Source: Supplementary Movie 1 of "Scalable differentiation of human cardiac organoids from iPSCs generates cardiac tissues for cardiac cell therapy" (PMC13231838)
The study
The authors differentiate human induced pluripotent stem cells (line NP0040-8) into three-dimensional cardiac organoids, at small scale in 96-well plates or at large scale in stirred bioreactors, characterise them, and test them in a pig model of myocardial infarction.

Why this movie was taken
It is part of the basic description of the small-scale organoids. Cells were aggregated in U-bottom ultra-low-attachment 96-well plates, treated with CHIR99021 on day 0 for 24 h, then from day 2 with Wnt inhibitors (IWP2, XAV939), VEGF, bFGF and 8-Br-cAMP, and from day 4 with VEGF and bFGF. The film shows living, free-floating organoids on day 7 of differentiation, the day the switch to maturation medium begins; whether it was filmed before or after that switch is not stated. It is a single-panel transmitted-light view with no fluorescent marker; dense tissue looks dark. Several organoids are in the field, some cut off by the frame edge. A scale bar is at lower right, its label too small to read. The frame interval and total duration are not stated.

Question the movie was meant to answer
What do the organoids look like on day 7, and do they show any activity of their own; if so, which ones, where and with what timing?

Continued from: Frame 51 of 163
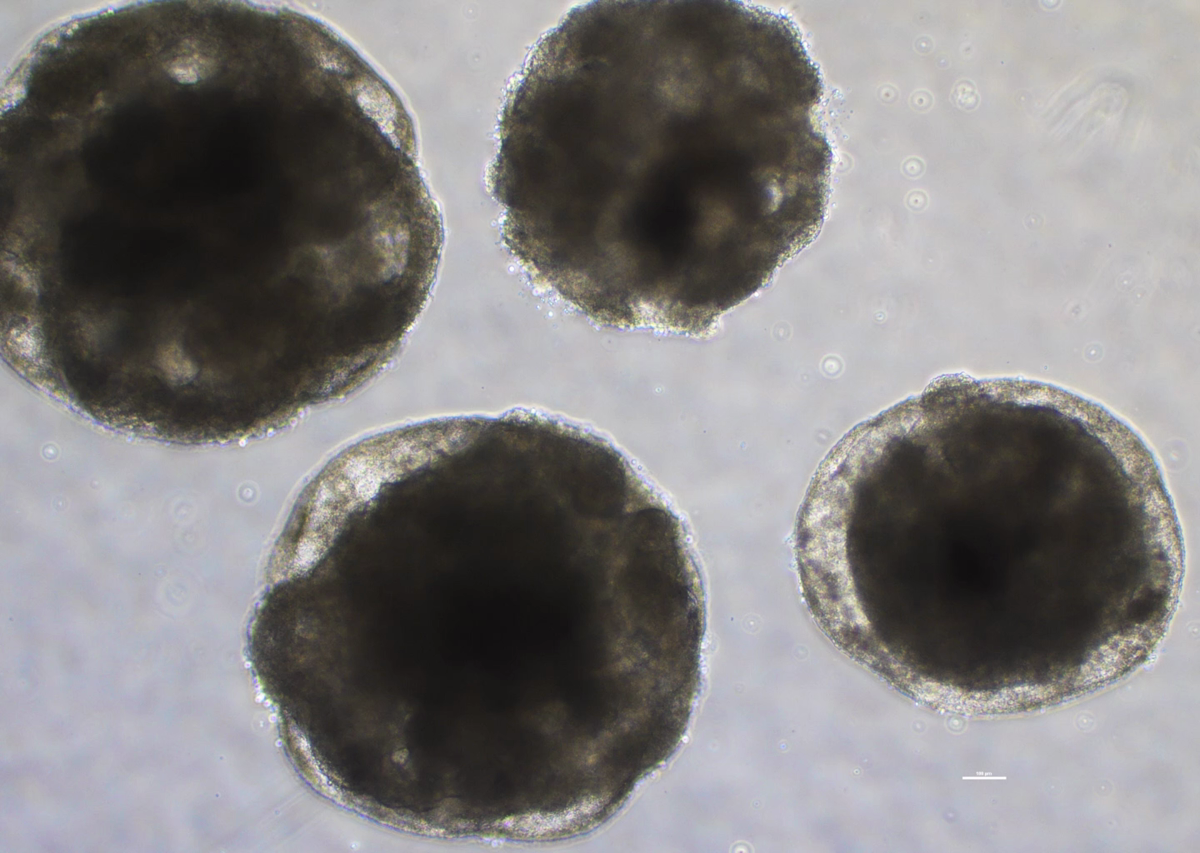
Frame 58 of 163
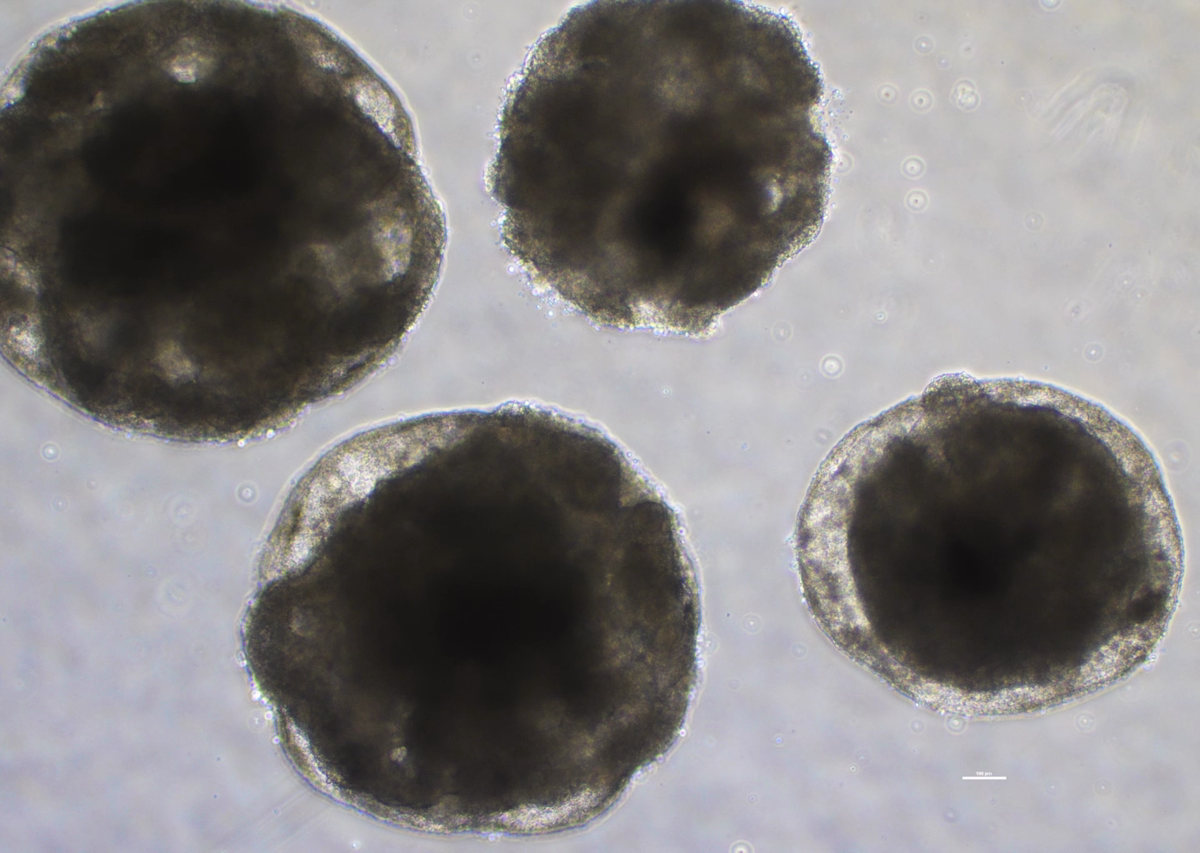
The central organoid finishes its second return stroke and settles, so its whole cycle of out, turn, back and rest has now repeated in the same order. The margin, crescent and notch move toward the upper-left neighbour, mostly in the first two intervals, then slow and barely move. The deep lower landmark again lags far behind, so the same part of the body does most of the moving. A stable conduction path through the same coupled cardiomyocytes would explain this reproducibility. The gradual end of the return, against the sharp outward start, favours relaxation over active shortening.

The upper-left organoid relaxes during the same frames: its lower margin draws in and the side facing the ragged organoid moves outward past its resting position. It made the same recovery during the first cycle, but then earlier relative to its neighbour, so the two phases are sliding and a simple push is a poor explanation.

The rimmed organoid regains its remaining pole-to-pole length, its lower pole easing down. The ragged organoid rests with its flank fully out. Both are in the quiet part of cycles that began within a few frames of each other.

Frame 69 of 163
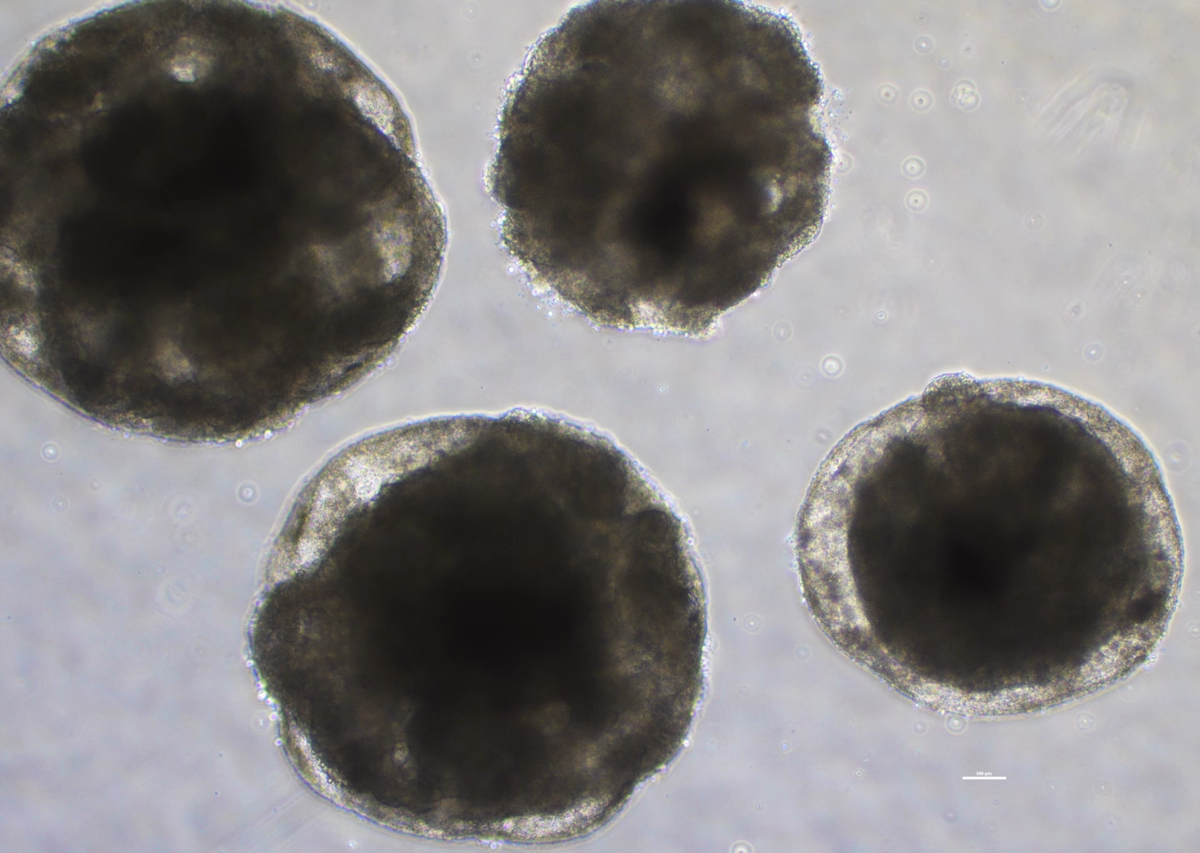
The central organoid rests through most of this interval, then starts a third outward stroke. Its margin, crescent and notch barely move until the last two or three frames, when they shift together away from the upper-left neighbour. This onset comes 31–32 frames after the second, matching the spacing of the first two, so the coupled cells are firing at nearly regular intervals. In other iPSC cultures, such a rhythm comes from immature cardiomyocytes that depolarise slowly between beats until they reach threshold, which would explain a quiet pause followed by an abrupt start. The deep lower landmark moves little and blurs, so the body probably tilts as before.

The upper-left organoid finishes settling and rests. As its neighbour starts to move, its lower margin follows slightly in the same direction, but its body does not deform, so this is probably passive drag across the narrow gap rather than a beat. The effect is about a tenth of the neighbour's own displacement or less over the body as a whole, which shows how weak mechanical coupling is here.

The rimmed and ragged organoids stay at rest in their extended shapes, so the central stroke recruits neither.

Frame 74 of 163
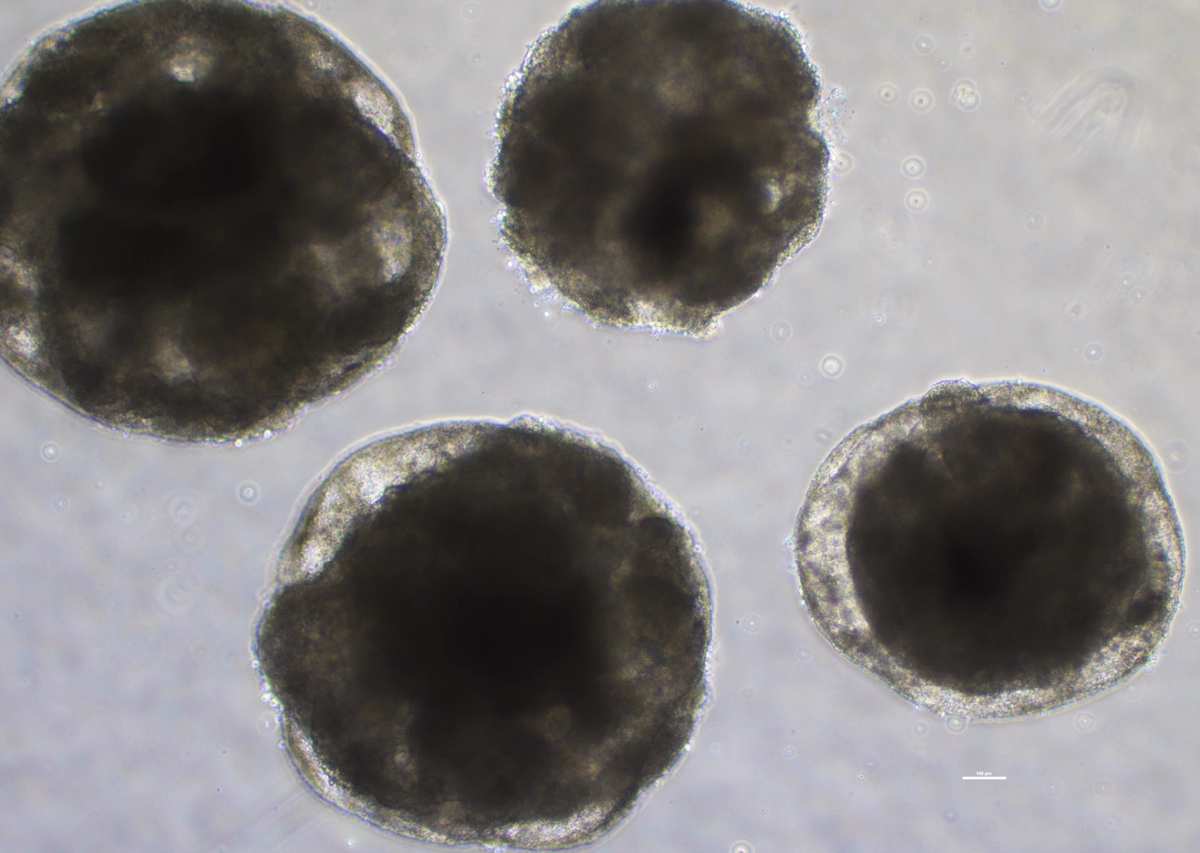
The rimmed and ragged organoids contract almost together. The rimmed one fires abruptly about halfway through: its upper pole drops, the core and lower pole follow by a smaller amount, and the body begins to shorten from pole to pole while its flanks edge apart. The same jolt with shortening came about 39 frames earlier, so this repeat makes its own contraction likely, although tilt could contribute. Contractile cells in the core may be pulling on the translucent zone and outer layer.

The ragged organoid's far flank pulls inward from about one frame later and its clear spot moves with it, repeating the contraction that began about 38 frames before. A repeated quick inward pull that shrinks the outline is good evidence for a beat. The close timing could reflect similar intrinsic rates meeting by chance, since the two bodies do not touch.

The central organoid completes most of its third outward stroke in the first two intervals, then creeps on. Both smaller bodies start after that fast phase, and free debris stays put, which argues against a simultaneous push. The upper-left organoid holds its shape.

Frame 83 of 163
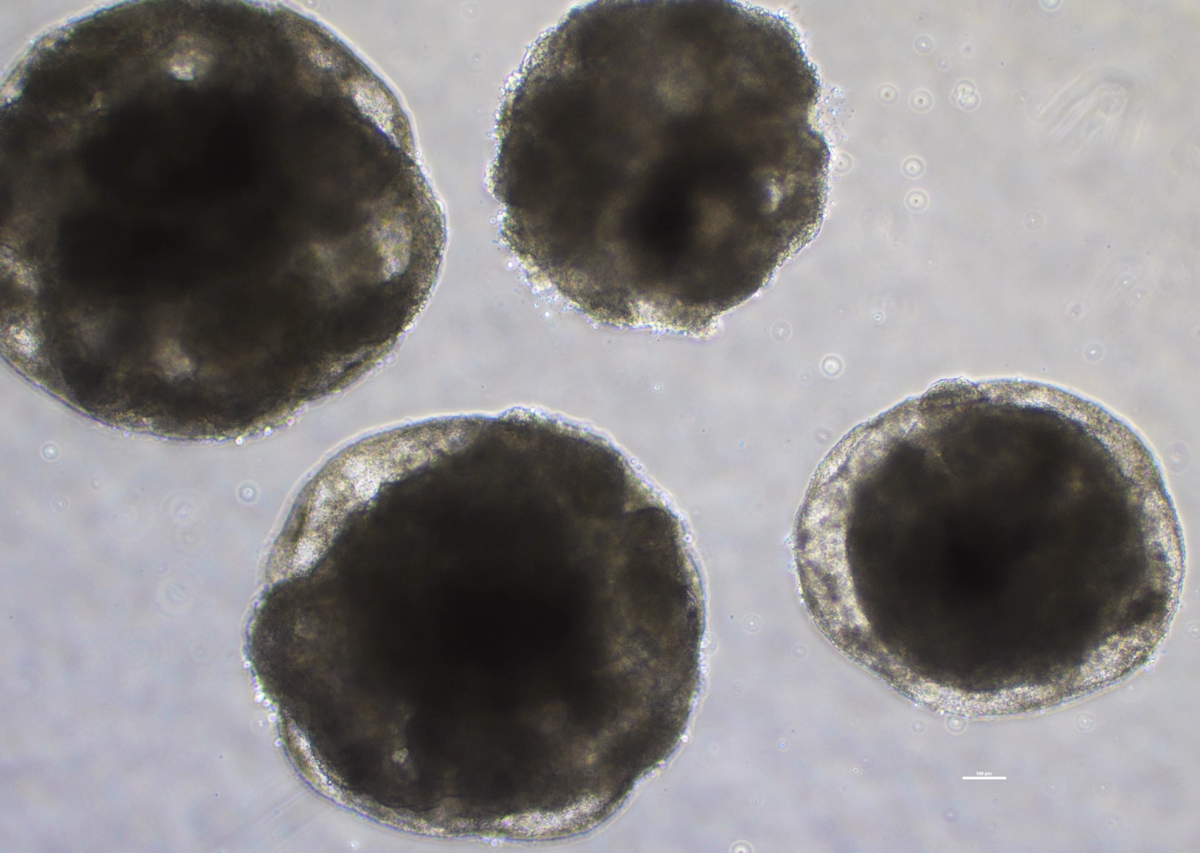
The central organoid creeps to its third peak in the first few frames, turns, and is about half-way back by the end. The return builds over several frames rather than starting with a jump, and its half-way point again comes 31–32 frames after the previous one. The displaced phase, lasting nearly half the cycle, is therefore as reproducible as the pacing, as expected if the same coupled cardiomyocytes repeat one excitation–contraction sequence. The deep lower landmark moves much less than the notch and sharpens while a paler spot beside it fades, supporting tilt together with deformation. The difference in speed, fast out and slow back, keeps favouring the outward stroke as active.

The ragged organoid finishes its inward pull, holds for several frames and starts to relax in the last few. The rimmed organoid drops its jolt and rises, core and both poles together, but its pole-to-pole length stays shortened throughout. Its rise is thus recovery of position and not yet relaxation, and it begins well before the central return.

The upper-left organoid rests until a slight lurch in the last frame, perhaps the beginning of its next beat.

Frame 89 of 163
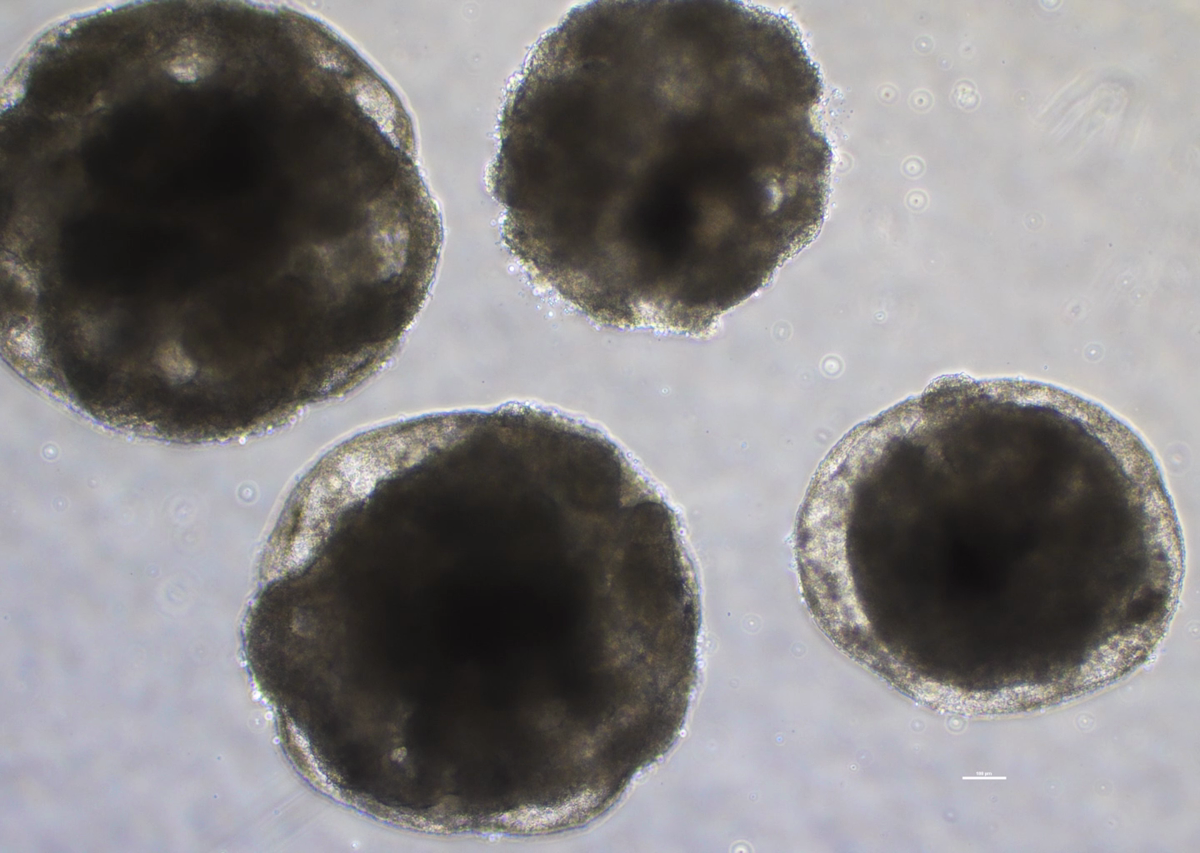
The central organoid completes its third return stroke and slows toward rest, so the same fast-out, slow-back sequence has now run three times. Its margin, notch and crescent move toward the upper-left neighbour mainly in the early frames, then barely creep, while the deep lower landmark moves much less. The same coupled cells probably drive it each time.

The upper-left organoid beats again: the side facing the ragged organoid draws in quickly and its lower margin shifts outward in the later frames. The previous such contraction came about 43 frames earlier and began before its neighbour's return stroke; now it comes after most of that return. This shifting phase suggests a separate, slower pacemaker, as expected without electrical contact, and argues against a push through the medium.

The ragged organoid's far flank moves back out and nearly completes its relaxation, so it has now run two full contractions of matching size. Its rhythm looks real. The rimmed organoid's two poles rise together, and only in the last frames does its pole-to-pole length begin to recover, a slow relaxation after a brisk contraction, though tilt remains possible.

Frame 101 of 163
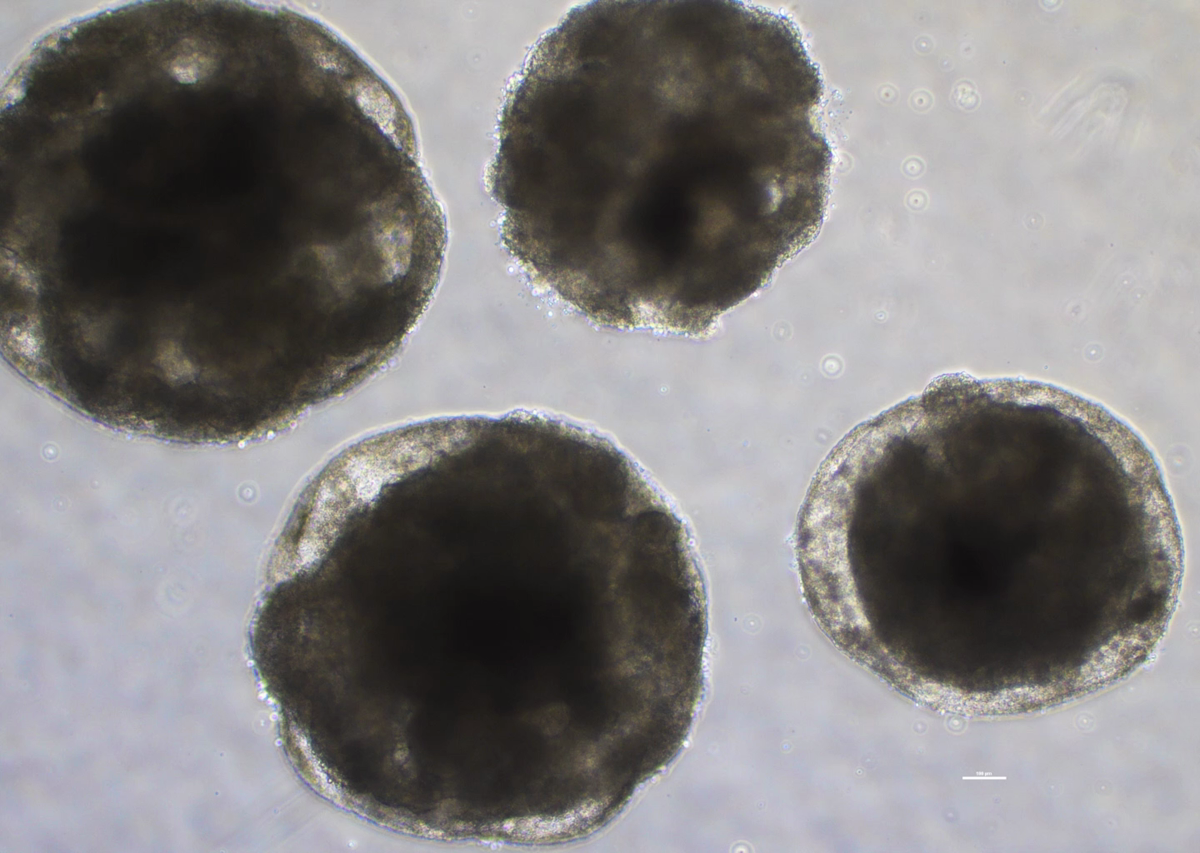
The central organoid rests through nearly the whole interval, then begins a fourth outward stroke in the last two or three frames, so its spontaneous rhythm continues with the pacing unchanged. Its margin and crescent move away from the upper-left neighbour about 32 frames after the third onset, again matching the earlier 31–32. In other iPSC cultures, slow depolarisation to threshold in a dominant group of cells keeps such time, though voltage is not visible here. The deep lower landmark moves little but blurs as a paler patch appears nearby, while the clear wedge at the notch narrows. This reverses the deformation of the return stroke, so the wall strain follows the cycle.

The upper-left organoid relaxes gradually: the side facing the ragged organoid moves out over most of the interval, past its resting position. In the last frames the lower margin also shifts slightly outward just as the central body moves off, which is probably passive drag like that seen at the previous stroke rather than a new contraction.

The rimmed organoid slowly regains its remaining pole-to-pole length, and the ragged one rests with its flank out. Neither responds to the central stroke with a beat.

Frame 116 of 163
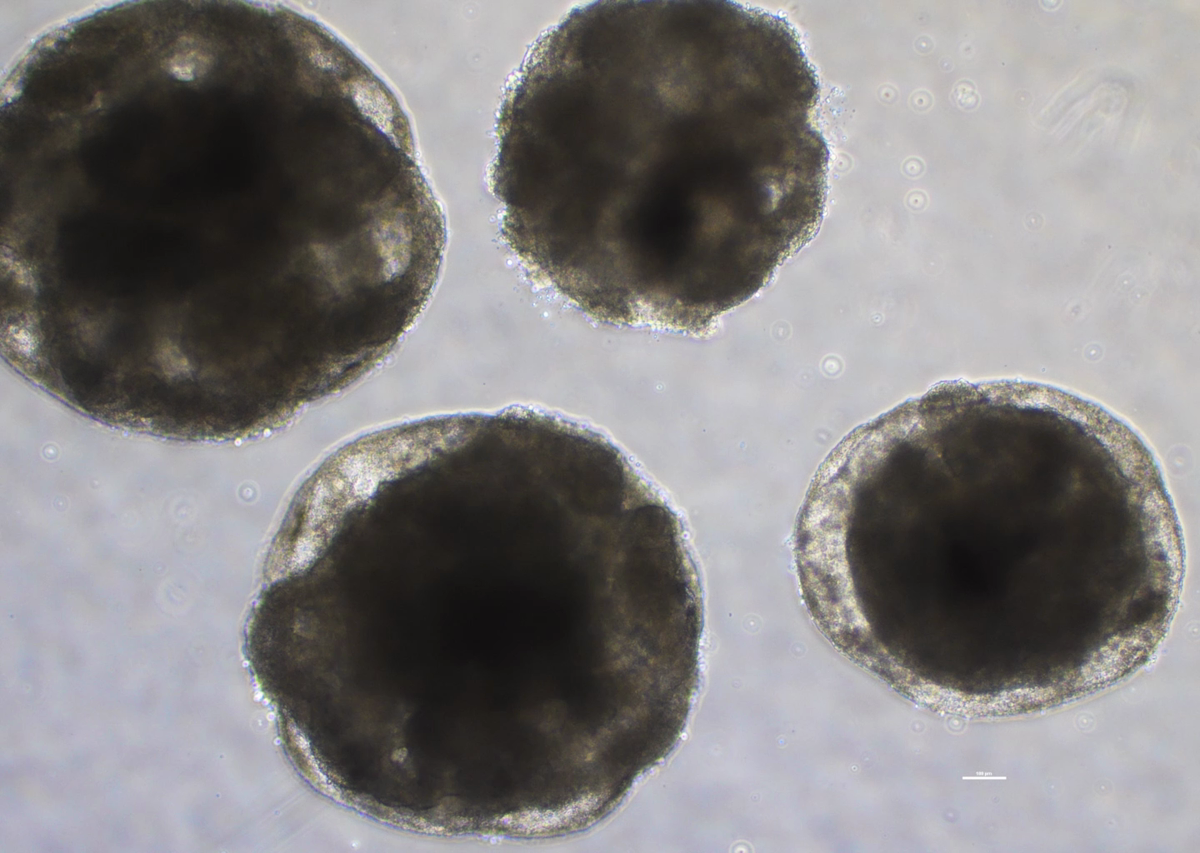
The rimmed organoid contracts again in the last few frames. Its upper pole drops sharply, the core and lower pole follow by a smaller amount, and the body shortens from pole to pole as its flanks edge apart. This comes about 40 frames after the previous contraction, against 31–32 for the central body, and falls this time during the central return, so a push from that neighbour is an unlikely cause.

The ragged organoid's far flank pulls inward and its indentation deepens at about the same time, some 39 frames after its last contraction. The outline shrinks by about the same small amount as before, so it is beating repeatedly. Its start has moved from slightly after the rimmed body's to level with it, which suggests similar but separate rates.

The central organoid completes its fourth outward stroke, creeps to its peak near the middle of the interval, then returns over the last half-dozen frames. The wedge at its notch widens and the deep landmark sharpens with little movement, repeating the same deformation.

The upper-left organoid's lower margin draws in gradually to rest, completing its relaxation. These differing phases fit separate pacemaker groups without electrical contact.

